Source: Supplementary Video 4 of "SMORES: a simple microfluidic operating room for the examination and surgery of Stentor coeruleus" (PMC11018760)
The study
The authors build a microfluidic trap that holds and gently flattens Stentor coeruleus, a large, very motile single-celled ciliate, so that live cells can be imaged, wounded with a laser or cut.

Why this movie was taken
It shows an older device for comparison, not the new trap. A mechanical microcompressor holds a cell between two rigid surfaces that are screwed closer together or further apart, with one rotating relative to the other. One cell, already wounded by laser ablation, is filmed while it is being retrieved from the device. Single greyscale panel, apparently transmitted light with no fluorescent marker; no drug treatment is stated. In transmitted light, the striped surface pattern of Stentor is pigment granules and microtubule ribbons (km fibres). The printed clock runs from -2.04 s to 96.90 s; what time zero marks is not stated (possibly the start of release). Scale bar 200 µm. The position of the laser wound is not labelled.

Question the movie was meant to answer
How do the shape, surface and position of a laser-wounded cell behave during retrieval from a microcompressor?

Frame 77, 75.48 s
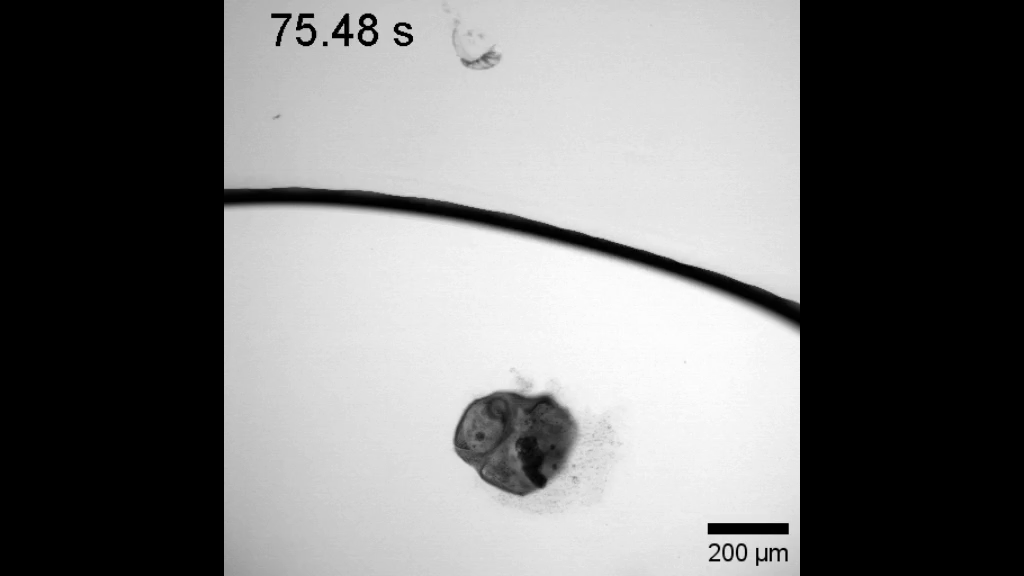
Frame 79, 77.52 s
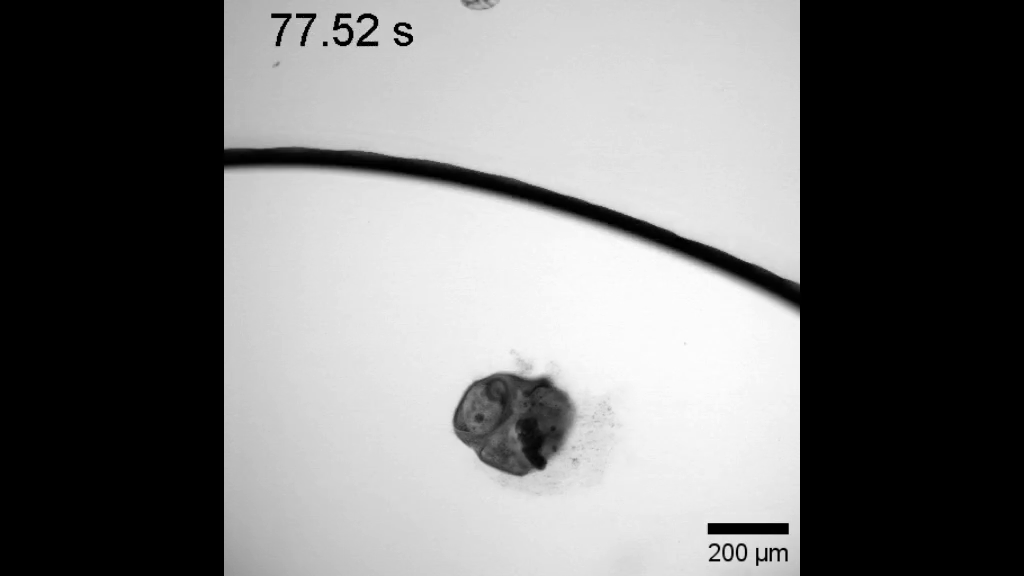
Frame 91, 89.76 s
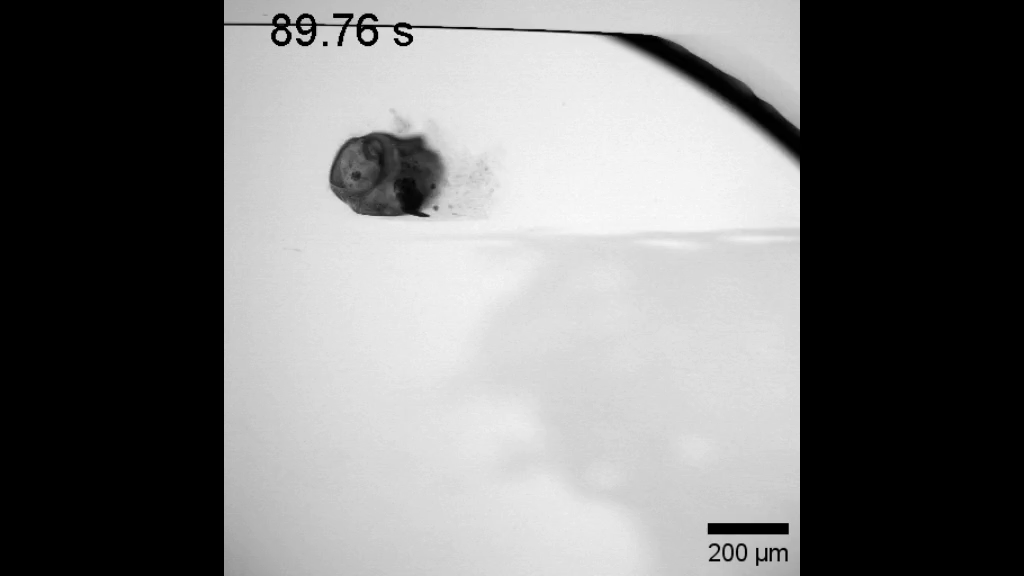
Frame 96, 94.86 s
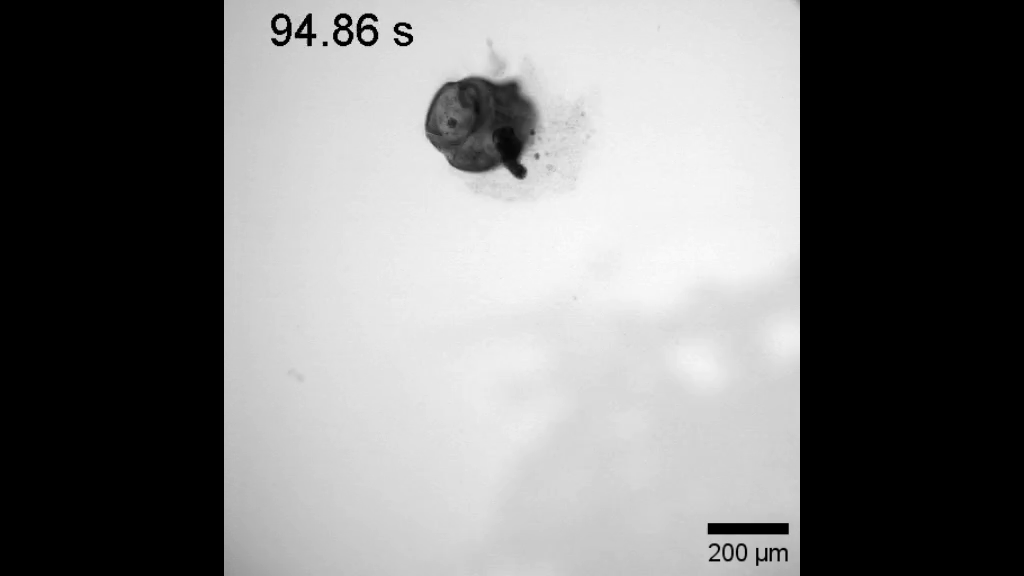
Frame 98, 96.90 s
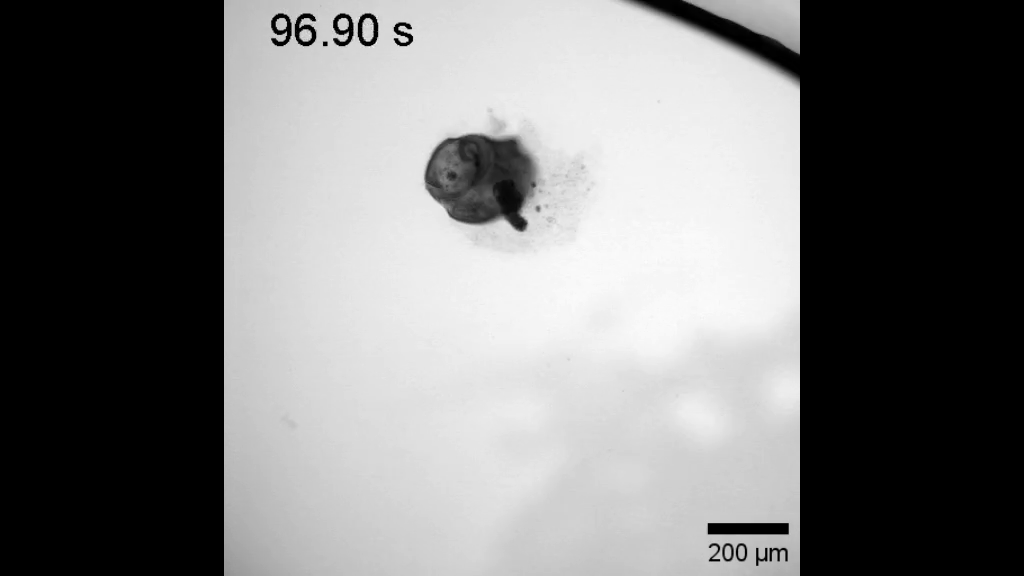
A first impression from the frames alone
The residue has a sharp outer limit and aligned rows, as if the cortex left a print of its earlier footprint on a plate. Seen: the halo lies only on the sides from which the cell retreated. It has a curved outer limit, comes into focus when the cell blurs, and contains streaky, roughly aligned grains in the late quiet frames. Earlier measurement matched its limit to the outline near 35 s. Known: Stentor carries pigment granules in longitudinal stripes. Inference: flattened cortex may have stuck to a plate and left pigment, mucus or cortical material in stripe order as the margin peeled back. An ordered print would differ from a random leak and would record both adhesion and the order of retreat.

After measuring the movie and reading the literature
Wounded Stentor leaves a speckled patch behind
One wounded giant single cell, shrinking while it was freed from a press, left a thin, fixed, speckled patch inside the area it had covered about a minute earlier, but the specks could not be shown to keep the cell's stripe pattern.

Stentor carries blue pigment in stripes between rows of cilia. The claim is that a flattened, wounded cell left a print of those stripes on a plate as it shrank. The test it needs came out against it: a row test that detects the posterior stripes of frames 1-2 in about a third of windows finds none in the patch in frames 76, 87-90 and 98-100, and 0.12 in frame 85 against 0.04 for random grains. The test misses fainter stripes too, so an ordered print is unsupported rather than excluded. Adhesion and composition cannot be tested in this movie.

The patch itself is real, in this one cell. Its grains in frame 86 are found again in frames 75-79 and, after a field jump of about 240 pixels, in frames 97-100, with correlations of 0.53-0.79 against at most 0.23 elsewhere; frames 66-71 gave no reliable match. The grains come into focus as the cell goes out of focus. Darkness at a fixed corner holds steady from frame 52 to 100, so the material is not freely spreading.

The patch lies within an earlier footprint but does not trace it. Depending on threshold, 10-13 of 13 points on its limit fall inside the outlines at 26-31 s, 9 inside that at 33.7 s and 3 inside that at 34.7 s; a frame caught in mid-shear gives 5. A bare margin, median 26-58 µm, separates the limit from the 26-31 s outline, which counts against a full print of the footprint. The limit is graded, 28-78 µm wide on the right. Early registration rests on one speck. Residue is visible from 29.6 s.

Streaks are locally aligned in the late frames, but not consistently in frame 76. In-focus debris is also wider along scan lines, and plate drag could align grains.

The source paper says this device sheared and further damaged the cell. Its Figure 6a shows a similar speckled disc left by a laser-wounded Stentor in the other device, described as debris with the shape of the ablated region. The movie patch may be the ablated area itself; the wound is unlabelled and the cell hides most of the patch. Spilled Stentor cytoplasm is known to stick to glass and be abandoned.

I conclude that material from this cell stuck to a plate and was left as it withdrew (about 70%): a new case of a known kind. A striped print remains possible (about 15%). No other movie shows a comparable release.

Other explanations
The first two concern the nature or source of the stuck material and overlap with the best explanation, so figures do not sum to 100%.
1. Laser-ablated patch, as in Fig. 6a: about 35%. For: similar look, cell known to be ablated, bare margin around the patch, straight right side with a corner. Against: wound position unlabelled; the patch would be large (over 250 µm across); most of it is hidden; a circle fit left 7 px scatter and used contaminated edge points.
2. Leaked cytoplasm or granules with no cortex order: about 40%. For: no periodic rows, graded edge. Against: no spread or wash-out from frame 52 to 100, though stuck leakage would also stay.
3. Imaging cause of the streaks (line scan, codec, resampling): likely contributes. Lag-2 autocorrelation is 0.38 horizontal v -0.08 vertical in frame 85 but 0.47 v 0.27 in frames 98-100; other in-focus debris is also wider horizontally (0.66 v 0.43), while cell granules in frame 63 are not (0.68 v 0.69). It cannot make the halo itself, and the upper patch is tilted in the late frames.
4. Drag streaks from plate rotation: about 30% for streak direction; aligned grains without stripe order; not separable here.
5. Pre-existing dirt on the plate: under 5%. The area outside the cell looked clear in frames 29-30 apart from one speck, but the plate under the cell could not be seen.

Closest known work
Nearest: PMC11018760 (opened, source; Fig. 6a viewed): same species and lab, a granular patch of defined shape left after laser ablation and release. There its shape is that of the ablated region, in the cage trap; left as new here is only that, in one cell in a microcompressor, a fixed patch lies within the earlier footprint and is present from 29.6 s. PMC8017755 (opened): spilled cytoplasm of wounded Stentor sticks to glass/PDMS, cells twist or pull away and leave debris. Same: adhesion and abandonment. Differs: no footprint shape or order in the passages read. PMC12528690 (opened): retracting apoptotic animal cells leave a substrate-bound footprint within the original boundary. Differs: actin-rich, apoptotic, adherent cells. PMC8511388 (opened): stripes are pigment between ciliary rows; no plate print in the passages read. Ten searches on cortex residue, ciliate ghosts on glass, granule release and microcompressors used or attempted in this line gave no ordered print among titles and openings (33-36 are the eight run).

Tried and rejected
Circle fit to the patch as an ablation region: dropped, edge points contaminated by the dark curve in the background fit. Plume-template registration before frame 36: matched the wrong place, replaced by a speck beside the cell. Structure-tensor direction of cell stripes in frame 1: unstable because stripes bend (tail 68 deg although they run near-horizontal to the eye), so no stripe-to-row angle is claimed. Lower-margin orientation (coherence 0.53-0.84) rejected as biased by the cell-edge gradient. Frame-85 weak row signal (0.12) did not hold in frames 76, 87-90 or 98-100.

